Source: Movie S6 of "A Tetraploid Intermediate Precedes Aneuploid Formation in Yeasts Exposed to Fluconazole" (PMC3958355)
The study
The authors expose the normally diploid fungal pathogen Candida albicans, growing as budding yeast, to the antifungal fluconazole, which blocks ergosterol synthesis. They follow bud growth, nuclei and spindles by time-lapse microscopy and measure DNA content.

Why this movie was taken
It follows an individual living cell and its buds during fluconazole exposure. Left panel: transmitted light, showing cell outlines and buds. Right panel: fluorescence of the same field. Red is Nop1-RFP, a nucleolar protein used to follow the nucleus; it does not mark the whole nucleus. Green is Tub1-GFP (tubulin), marking microtubules and the spindle, over a diffuse green background. Cells were held in a microfluidic chamber under flowing medium; the methods give 10 µg/ml fluconazole and z-stacks of five planes every 5 min. The movie's own frame interval is not stated separately. No clock or scale bar is seen in the frames supplied.

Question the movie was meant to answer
As this cell buds and divides in the drug, how do its nucleoli and spindles behave, and how are they distributed among the connected cell bodies?

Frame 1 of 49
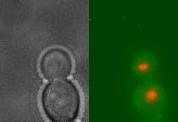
These are budding *Candida albicans* cells, normally diploid, which divide by growing a bud through a narrow neck. In an untreated cycle, the mother duplicates its DNA and spindle pole body, and a spindle aligned through the neck then elongates to leave one nucleus in each body. The spindle disassembles, a septum closes the neck and the daughter separates. Bud growth, nuclear division and separation must therefore stay in step. Fluconazole, by blocking ergosterol synthesis, alters the membranes on which budding and cytokinesis depend, and the movie asks whether that coordination holds.

Here a large, round bud is still joined to its oval mother at a constricted neck, and each body holds a single compact Nop1 focus. One nucleolus per body suggests that a nuclear division has already distributed one nucleus to each, although Nop1 reports only the nucleolus and the division itself was not filmed. Tub1 is diffuse in both cytoplasms with no distinct spindle bar, fitting a pair between mitoses, though a short or out-of-focus spindle could be missed. Attachment alone cannot show whether cytokinesis is finished. Bright edges at the mother's far end resemble those at the neck, so another body may be attached just out of view.

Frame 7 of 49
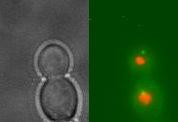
The two joined bodies each now show a small microtubule-organizing site next to their nucleolus, suggesting that each has its own nucleus with its own spindle pole body. A compact Tub1 focus becomes visible beside both Nop1 signals about halfway through the interval and persists, shifting position around the nucleolus. Each is probably a spindle pole body with short microtubules, or a very short spindle seen as a dot; neither has lengthened into a bar, so no anaphase is visible. The near-simultaneous appearance could mean that the two nuclei are moving through the cycle together, but the pole bodies may simply have come into focus.

The nucleoli also sit farther apart than before, mostly after one abrupt shift, and each remains a single mass. With no spindle spanning the neck, this looks like nuclear repositioning within each body rather than division. Mother and bud stay attached, and neither shows a new bud.

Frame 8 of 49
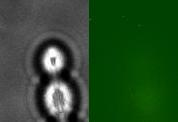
Neither nucleoli nor microtubules can be read at this time point, and nothing suggests the cells themselves have changed state. The Nop1 and Tub1 foci vanish from both bodies within one frame, just as the cell outlines turn into broad dark rims with bright centres, so the whole field has dropped out of focus. Nucleolar breakdown or spindle pole loss would not alter the optics of the cell wall at the same moment, and diffuse Tub1 haze still lies over the cells.

Mother and bud keep their sizes and stay joined at the neck, with no new bud evident. The mother's far end narrows between two dark notches much like those at the bud neck, which strengthens the earlier suspicion that a third body is attached there. Just before focus was lost, a faint line crossed the bud neck, possibly a septum, so the two cytoplasms may already be partitioned even though the cells have not separated.

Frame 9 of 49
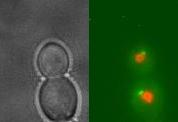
Both nuclei have come through the lost frame unchanged, which confirms that the disappearance of Nop1 and Tub1 was a focus problem and not nucleolar or spindle breakdown. Each body again holds one compact nucleolus with a single Tub1 focus at its edge, so the two probably remain in the same pre-anaphase state, with a spindle pole body or a very short spindle beside each nucleolus. The mother's focus lies on the neck-facing side of its nucleolus and the bud's on the far side; no Tub1 bar links them.

A thin line now clearly spans the neck, strengthening the case for a septum. Mother and bud have therefore probably completed, or nearly completed, their partition yet remain attached, although transmitted light cannot show whether the septum is sealed. *C. albicans* yeast cells can stay joined for a while without drug, so attachment alone is not yet evidence of a fluconazole defect. Neither body shows a new bud.

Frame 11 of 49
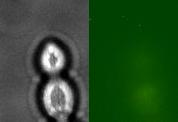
The bud may be starting polarized growth at its pole opposite the neck, an early sign that it is entering a new budding cycle while still attached. Just before focus is lost again, its rounded end becomes slightly pointed with a small bright patch beneath, and the defocused outline also tapers there. No neck or separate bud has formed, so this remains tentative.

The mother's microtubule-organizing site has probably moved around its nucleus. In the last sharp view, its Tub1 focus overlaps the neck-facing edge of the nucleolus, which looks notched, instead of sitting beside it. Rotation of the nucleus or a small change in height would explain this, and the nucleolus is still one mass. The bud's Tub1 focus stays on the far side of its nucleolus, near the tapering pole. No elongated spindle is seen in either body; the present absence of both markers is defocus and says nothing about mitosis.

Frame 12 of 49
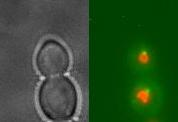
A third nucleus probably lies in a body attached to the mother's far end. A faint Nop1 glow now enters at the edge of view, just beyond where the mother's outline flattens between neck-like bright edges. This strengthens the earlier suspicion of a chain of at least three bodies, each perhaps with its own nucleus, although most of the third is out of sight.

The bud keeps its tapered, egg-like end now that focus has returned, so the narrowing was not just a defocus effect. This fits early polarized growth at the pole opposite the neck, where its Tub1 focus also lies, but no new neck has formed.

Neither nucleus has entered anaphase: each nucleolus still has one small Tub1 focus and no elongated spindle. The mother's focus again sits beside its nucleolus on the neck-facing side, so its earlier overlap was probably nuclear rotation or a height change. Her nucleolus looks lobed but remains one mass. The septum-like line persists across the neck.

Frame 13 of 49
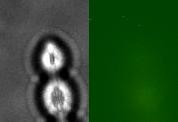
Mother and bud show no detectable cell-cycle progress over this single frame: they keep their sizes, stay joined at the neck and show no separate new bud. Nop1 and Tub1 have blurred into a faint haze, strongest over the mother, while the cell walls again become broad dark rims. This is another loss of focus, so it says nothing about nucleolar breakdown or the state of either spindle, and any mitotic step taken now would be missed.

The bud's shape is still informative. Its interior narrows to a teardrop toward the pole opposite the neck, matching the taper seen in focus, so the asymmetry probably belongs to the cell and still fits early polarized growth there. The mother's far end again narrows between two dark notches like those at the bud neck, which is consistent with an attached third body but adds no new evidence about its nucleus. The septum-like line cannot be judged here.

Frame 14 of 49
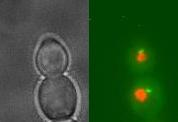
Both nuclei remain undivided: with focus restored, each body still holds one Nop1 mass and one small Tub1 structure, so the blur hid no completed division. The mother's Tub1 signal now lies to the side of her nucleolus, slightly toward the neck, and looks like a short streak. This could be a short pre-anaphase spindle or a spindle pole body with a few microtubules. Its shifting position suggests that the nucleus is turning or the microtubules are pivoting. The bud's Tub1 structure is also slightly elongated but stays on the side away from the neck, and no spindle crosses between the bodies.

The bud keeps its tapered end without forming a new neck, so renewed polarized growth remains only probable. The septum-like line is fainter here, probably because of the focal plane. A flat, neck-like boundary at the mother's far end still supports an attached third body, although the Nop1 glow that hinted at its nucleus is not visible now.

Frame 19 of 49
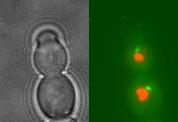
The first bud, now better called the daughter, has become a mother itself while still attached to its own mother. Its tapered pole grows into a broad, rounded cap set off by a shallow constriction, which widens steadily over the interval. This confirms the earlier suspicion of polarized growth and means a new budding cycle has begun before the cells separated. The septum-like line returns at the older neck, so the cytoplasms are probably partitioned, with only wall separation outstanding.

The nuclear cycle is under way in both bodies, but only the daughter has a visible bud to go with it. Each body keeps one nucleolus and a short Tub1 streak of similar length, probably a short preanaphase spindle. An undivided nucleus is normal at this stage: in an untreated cell filmed for the same study, the Tub1 focus brightens as the bud emerges and the nucleolus stays in the mother until the bud is large. The mother is the unusual one, because she carries the same structure with no bud in view; one hidden beyond her far end cannot be excluded. The daughter's streak faces the new bud and reaches slightly toward it, perhaps through cytoplasmic microtubules that will orient the nucleus. Faint Tub1 haze now extends into the bud, as expected of shared cytoplasm. Neither cell shows an anaphase spindle.

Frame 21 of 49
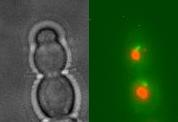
The daughter's bud keeps growing while both nuclei stay in a pre-anaphase state, the usual order for a budding yeast with a still-small bud. The bud swells from a shallow cap into a rounder body with a more defined neck, and it still contains no nucleolus. The mismatch lies in the mother, whose nucleus carries a matching Tub1 structure although she has no visible bud.

In the daughter, Tub1 forms a short streak touching the bud-facing edge of the nucleolus; it points toward the bud, then tilts obliquely. In the mother, a similar streak runs beside the nucleolus, then lies dimmer on its neck-facing side. These could be short spindles or bundles of cytoplasmic microtubules. Their swinging without steady lengthening suggests pivoting, probably as microtubules probe the cortex, though some dimming may be focus.

A weak Nop1-channel speck persists beside the daughter's nucleolus; it could be a small nucleolar fragment or autofluorescence, and is too faint to count as a second nucleus. The faint glow returning beyond the mother's far end modestly supports a nucleus in the attached third body.

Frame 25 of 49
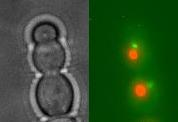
The daughter's bud is still enlarging while her nucleus stays undivided, as in an untreated cell with a bud of this size. It broadens steadily into a rounded, yeast-form body, now more than two-thirds of its parent's width across a wide neck, and no nucleolus has entered it.

In both cells, Tub1 stays short and keeps changing angle. The daughter's structure swings from an oblique streak to a brighter, compact body on the bud-facing side. The mother's sharpens into a streak, then shrinks to a dim spot farther from her nucleolus. Both often stand slightly apart from Nop1, probably because unmarked nucleoplasm lies between; in *S. cerevisiae* the spindle pole body sits opposite the nucleolus [PMC5558912]. These may be short preanaphase spindles; without sustained elongation, anaphase has not begun.

The weak Nop1-channel speck beside the daughter's nucleolus disappears, arguing against a stable second nucleolus. The third body's edge and returning glow beyond the mother strengthen the case for an attached, nucleated neighbour. The mother shows no visible bud.

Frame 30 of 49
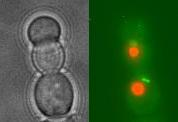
The daughter's bud has grown to about its parent's width without receiving a nucleolus, a size at which an untreated cell of the same study is close to dividing its nucleus. This alone is therefore not evidence that her mitosis is late. The bud widens steadily into a broad dome over a neck that stays wide. Tub1 haze fills it, as expected of cytoplasm shared with the daughter.

The mother now has the clearer spindle-like structure even though she shows no bud within view. Her Tub1 forms a crisp short bar beside the nucleolus, on the neck-facing side. It tilts one way, shrinks to a compact spot, then tilts the other way and back, without steady lengthening. This fits a short preanaphase spindle pivoting and sometimes seen end-on. If so, her mitotic cycle is advancing without a bud of her own, which is the real break in coordination here, although a bud hidden out of view cannot be excluded.

The daughter's Tub1 stays a compact focus on the bud-facing side; its final blur is probably a focus change. Neither nucleolus has divided.

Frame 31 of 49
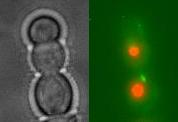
The mother's spindle-like structure has swung toward the mother–daughter axis, and its outer end now lies close to the old neck. Her Tub1 bar turns from nearly crosswise to steeply oblique while staying about the same length, so this is pivoting rather than anaphase elongation. Cytoplasmic microtubules pulling on the cortex probably turn it. Because it has swung back and forth before, this may be another transient tilt rather than stable alignment. Pointing at the old neck does not show that the neck is open: the septum-like line cannot be judged here.

The daughter's Tub1 focus fades to haze beside an unchanged single nucleolus. With the cell outlines also refocused, a height change is likelier than spindle loss. Her bud looks slightly smaller for the same optical reason; it still holds no nucleolus. The third body's wall is clearer beyond the mother's far end, further supporting a chain of connected cells.

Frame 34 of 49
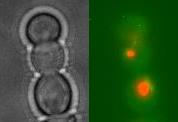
The daughter has probably entered anaphase, with her bud now as broad as she is. Her compact Tub1 focus first lengthens more than twofold into a thin bar, lying almost crosswise on the bud-facing side of the nucleolus. The nucleolus then stretches obliquely, and finally only a smaller, compact Nop1 mass remains in the daughter. A diffuse Nop1 glow now reaches across the new neck into the bud, with a faint thread leading toward it. This glow is probably the other nucleolar portion, out of focus, and the thread a remnant of the spindle, but a second distinct nucleolus is not yet resolved. The quick sequence fits spindle elongation pulling the nucleolus apart, which in *S. cerevisiae* happens late in anaphase [PMC5558912].

The mother follows closely. Her short Tub1 bar still swings, then in the last frame becomes a dimmer streak about half as long again, lying along the flank of her still undivided nucleolus. She is probably starting anaphase too, about two frames behind her daughter and with no bud to divide into. One frame cannot exclude a short spindle seen at a new angle.

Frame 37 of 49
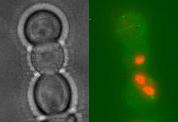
The mother has now pulled her nucleolus apart inside her own body, with no new bud visible to receive the second half. Her Tub1 streak stretches into a thin line running the length of her Nop1 mass, from near the old neck deep into her body, as the nucleolus draws out into a dumbbell. This is most simply an anaphase spindle elongating entirely within her. Two similar-sized Nop1 masses then stand about two-fifths of her length apart, but a bridge of signal never disappears, and by the last frame they lie about a quarter closer. The spindle has dimmed by then, leaving a Tub1 spot at the outer end, so it may be failing, although tilt could also shorten the gap. She may be becoming binucleate, but Nop1 cannot prove that the nuclear envelope has divided, and a hidden bud remains possible.

The daughter's anaphase is better supported: a fuzzy Nop1 mass appears well inside her bud, opposite the compact one she keeps, then fades to haze, probably by leaving focus. The two nuclei have thus divided within about two frames of each other. The cells stay joined, and nuclear division is going ahead in a mother that has not visibly budded.

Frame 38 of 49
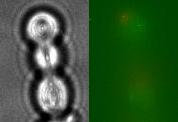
The daughter's bud now gives better evidence that it has received a nucleolar portion. A faint, localized Nop1 glow appears near its pole farthest from the new neck, just as the compact Nop1 masses in the daughter and mother blur to almost nothing. This loss is defocus, since all the cell walls turn into broad dark rims together. A signal that strengthens while the others fade probably comes from a nucleolus lying at a different height, which would also explain why the bud's portion seemed to fade to haze earlier. If so, anaphase has carried it far from the neck. The glow is weak and overlies a small persistent speck, so a sharp view is needed to confirm it.

The mother's two nucleoli merge into one dim haze, which does not mean that they have rejoined. Tub1 is too diffuse to show whether either spindle has disassembled. The cells remain joined, and the bud is still at least as broad as its parent, with no further growth or separation detectable.

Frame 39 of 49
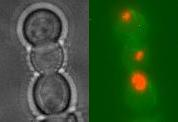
The daughter's bud now clearly holds its own nucleolus, confirming that her anaphase delivered a nucleolar portion across the new neck. With focus restored, a compact Nop1 mass lies near the bud's far pole and a similar small one remains in the daughter. Each carries roughly half the signal of her nucleolus before anaphase, as an even split would give.

The mother has gone the other way. Instead of two nucleoli she shows one oval Nop1 mass near the old neck, with no less signal than before she entered anaphase. Her nucleolus was already the larger, by about 1.4-fold; it now exceeds her daughter's at least threefold because only the daughter's was shared out. The mother's separated halves have probably come back together: with no bud to receive one, they stayed close and bridged, and spindle collapse could have let them coalesce, leaving duplicated material in one nucleus. That would raise her ploidy, but Nop1 does not measure DNA, and two nucleoli overlapping in projection could look similar. My earlier suggestion that she was becoming binucleate is therefore less secure.

No Tub1 bar is resolved in any body, consistent with spindle disassembly, though the signal is weak. All three bodies remain joined.

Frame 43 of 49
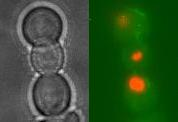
The mother has kept her Nop1 material together in one nucleolus, which strengthens the case that her separated halves rejoined. A slightly lobed, oblique mass rounds up gradually and never re-splits. Two nucleoli merely overlapping would probably have shown a gap as they shifted, so my earlier binucleate reading is now unlikely. Her nucleolus remains about three times her daughter's. Size alone would mean little, since hers was the larger from the start, but it did not shrink through mitosis as her daughter's did, fitting a nucleus that kept both products. DNA content is not measured here.

The daughter keeps one small nucleolus and her bud another, so their division has held. The bud's signal sharpens, then dims to haze, probably through focus.

No spindle bar is visible. A faint Tub1 spot comes and goes beside the mother's nucleolus, perhaps a pole body, and a thin streak near the bud's cortex suggests cytoplasmic microtubules, as expected after mitosis.

The three bodies remain joined. A rounded outline near the mother's far end is enlarging. It lies beyond the bright edge that marks her far neck, so it is more likely a bud of the third body than a late bud of her own, though its base is out of view.

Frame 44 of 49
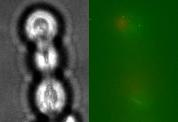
The three joined bodies show no detectable cell-cycle step over this single frame. Nop1 dims in all of them as the walls turn into broad dark rims, so this is another loss of focus, not nucleolar breakdown.

The shifted plane still carries some information. The bud's nucleolus, normally the faintest, is now the strongest Nop1 signal, while the mother's large one is a trace and the daughter's is lost. This supports the bud's nucleolus lying at a different height and explains why it has repeatedly faded to haze.

In the mother, a thin oblique Tub1 streak appears on the far side of her nucleolus from the old neck. Because it is resolved while her nucleolus is blurred, it is probably a cytoplasmic microtubule bundle near the upper or lower cortex. A new short spindle is less likely so soon after mitosis, but one frame cannot exclude it. The small rounded body at her far end persists, its parentage still unclear.

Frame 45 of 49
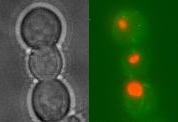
All three connected bodies have kept their post-mitotic Nop1 distribution through the defocus: one small nucleolus in the bud, one in the daughter and a single, much larger one in the mother. The mother's mass returns round and undivided, so her apparent reunion remains stable. This still fits one nucleus retaining both products of a failed segregation, although Nop1 size cannot establish ploidy.

No body has a distinct spindle bar, consistent with all three being between mitoses. The mother's oblique Tub1 streak is no longer resolved as a line. A small faint patch lies near where it was, and a short wisp now shows on the neck-facing side of her nucleolus. A set of cytoplasmic microtubules crossing her at different heights would explain all three better than one new spindle, though the signals are barely above background.

At the newer neck, a short dark line reaches inward from one edge. It could be an early septum between daughter and bud, but it does not visibly cross the neck and may be a wall fold. The bodies remain attached, and the small rounded outgrowth beyond the mother's far neck persists with its parent unresolved.

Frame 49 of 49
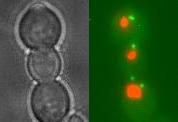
Microtubule-organizing sites reappear in all three bodies within a frame or two of each other, as they did in the two bodies early in the movie, so the connected cells are probably entering another cycle together. The mother may now have two. One Tub1 spot brightens beside her single large nucleolus, where a neck-facing wisp had been; a second brightens nearby and stays apart, with no bar joining them. Two spindle pole bodies are what a nucleus that kept both products of an unbudded mitosis should inherit, and they could give her a multipolar mitosis next. But the second spot lies in the plane of the old neck, not beside Nop1. It is closer to her nucleolus than to her daughter's, so it is probably hers, yet microtubules gathered at the neck itself would look the same. Her nucleolus stays undivided, and Nop1 cannot show her DNA content.

The daughter and her bud each have one small nucleolus with one Tub1 structure: in the daughter a spot lying at the newer neck, with the same ambiguity, and in the bud a spot that ends as a short bar, perhaps a new short spindle. The bud's far pole tapers into a small cap, so it is probably starting a bud of its own before separating. The dark line at the newer neck persists but still does not cross it. The chain thus ends with nucleolar material shared unequally among three connected bodies.

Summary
Budding yeast must coordinate bud growth, nuclear division and separation. In this fluconazole-exposed *C. albicans* chain, the daughter kept nucleus and bud in step, while her mother went through a nuclear cycle with no visible bud. Times assume 5 min per frame, which is not confirmed. At frame 1 a mother and daughter, still joined, each held one nucleolus, and both showed Tub1 foci from frame 4 (15 min). Between frames 10 and 19 (about 45–90 min) the daughter began budding at the pole opposite her mother. The new bud reached her width by frame 30 (145 min) without a nucleolus, while both cells kept short, pivoting Tub1 structures. That order is normal: an untreated cell from the same study also holds a short spindle until its bud is large. At frames 32–34 (155–165 min) the daughter probably entered anaphase, and by frame 39 (190 min) her bud held its own nucleolus. The mother's spindle lengthened about two frames behind (frames 34–35), inside her own body, and her nucleolus parted by frame 36 (175 min). By frame 39 she showed one large mass, which stayed single. At frame 49 (240 min) the three bodies remained joined.

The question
The movie answers this partly. The nucleoli are clear: the daughter's Nop1 signal was halved, with an equal share in her bud, while the mother's did not fall (frames 39, 45, 49). Her nucleolus went from about 1.4 to about 3 times her daughter's. The spindles are less clear. Short structures pivot before anaphase (frames 21–31) and elongation is caught only briefly (frames 32–35). At the end the mother has one Tub1 spot beside her nucleolus and probably a second, but that one lies at the old neck and its owner is uncertain (frame 49). The likeliest reading is that the daughter's nucleus segregated while the mother retained both products of hers. The movie cannot show whether her nucleus re-formed, her ploidy or how common this is: DNA is unlabelled, this is one chain, and her far end is cropped.

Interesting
First, the mother's nucleolus separated and then apparently reunited (frames 35–43). The gap was already closing at frame 37, and in another drug-treated chain from the study the mother's two nucleoli moved farther apart and stayed apart. A collapsed anaphase could therefore return duplicated chromosomes to one nucleus. I am moderately confident in the reunion, less so in its cause. Imaging a histone, a nuclear-envelope marker and a spindle pole body protein, with the whole mother in view, would test this and count her poles.

Second, the mother and daughter formed Tub1 foci and divided within about two frames of each other despite a septum-like line between them. They may share cytoplasm, or merely have started together. A shared cytoplasm might also let bud-derived signals release the mother from the checkpoint that normally holds a mispositioned spindle: in *C. albicans* lacking Int1 and Sep7, a leaky neck is linked to premature mitotic exit and to three-bodied cells with a common cytoplasm [PMC5797091]. My confidence is low. Photobleaching one body would test continuity, and many pairs would test synchrony.

Third, the daughter's bud ended about a quarter wider than she was, across a neck relatively wider than the untreated cell's, and formed an apical cap (frame 49). Weakened septin control or continued growth without separation could explain it. The size is clear, the cause a guess. Imaging septins and actin with and without drug would distinguish these.

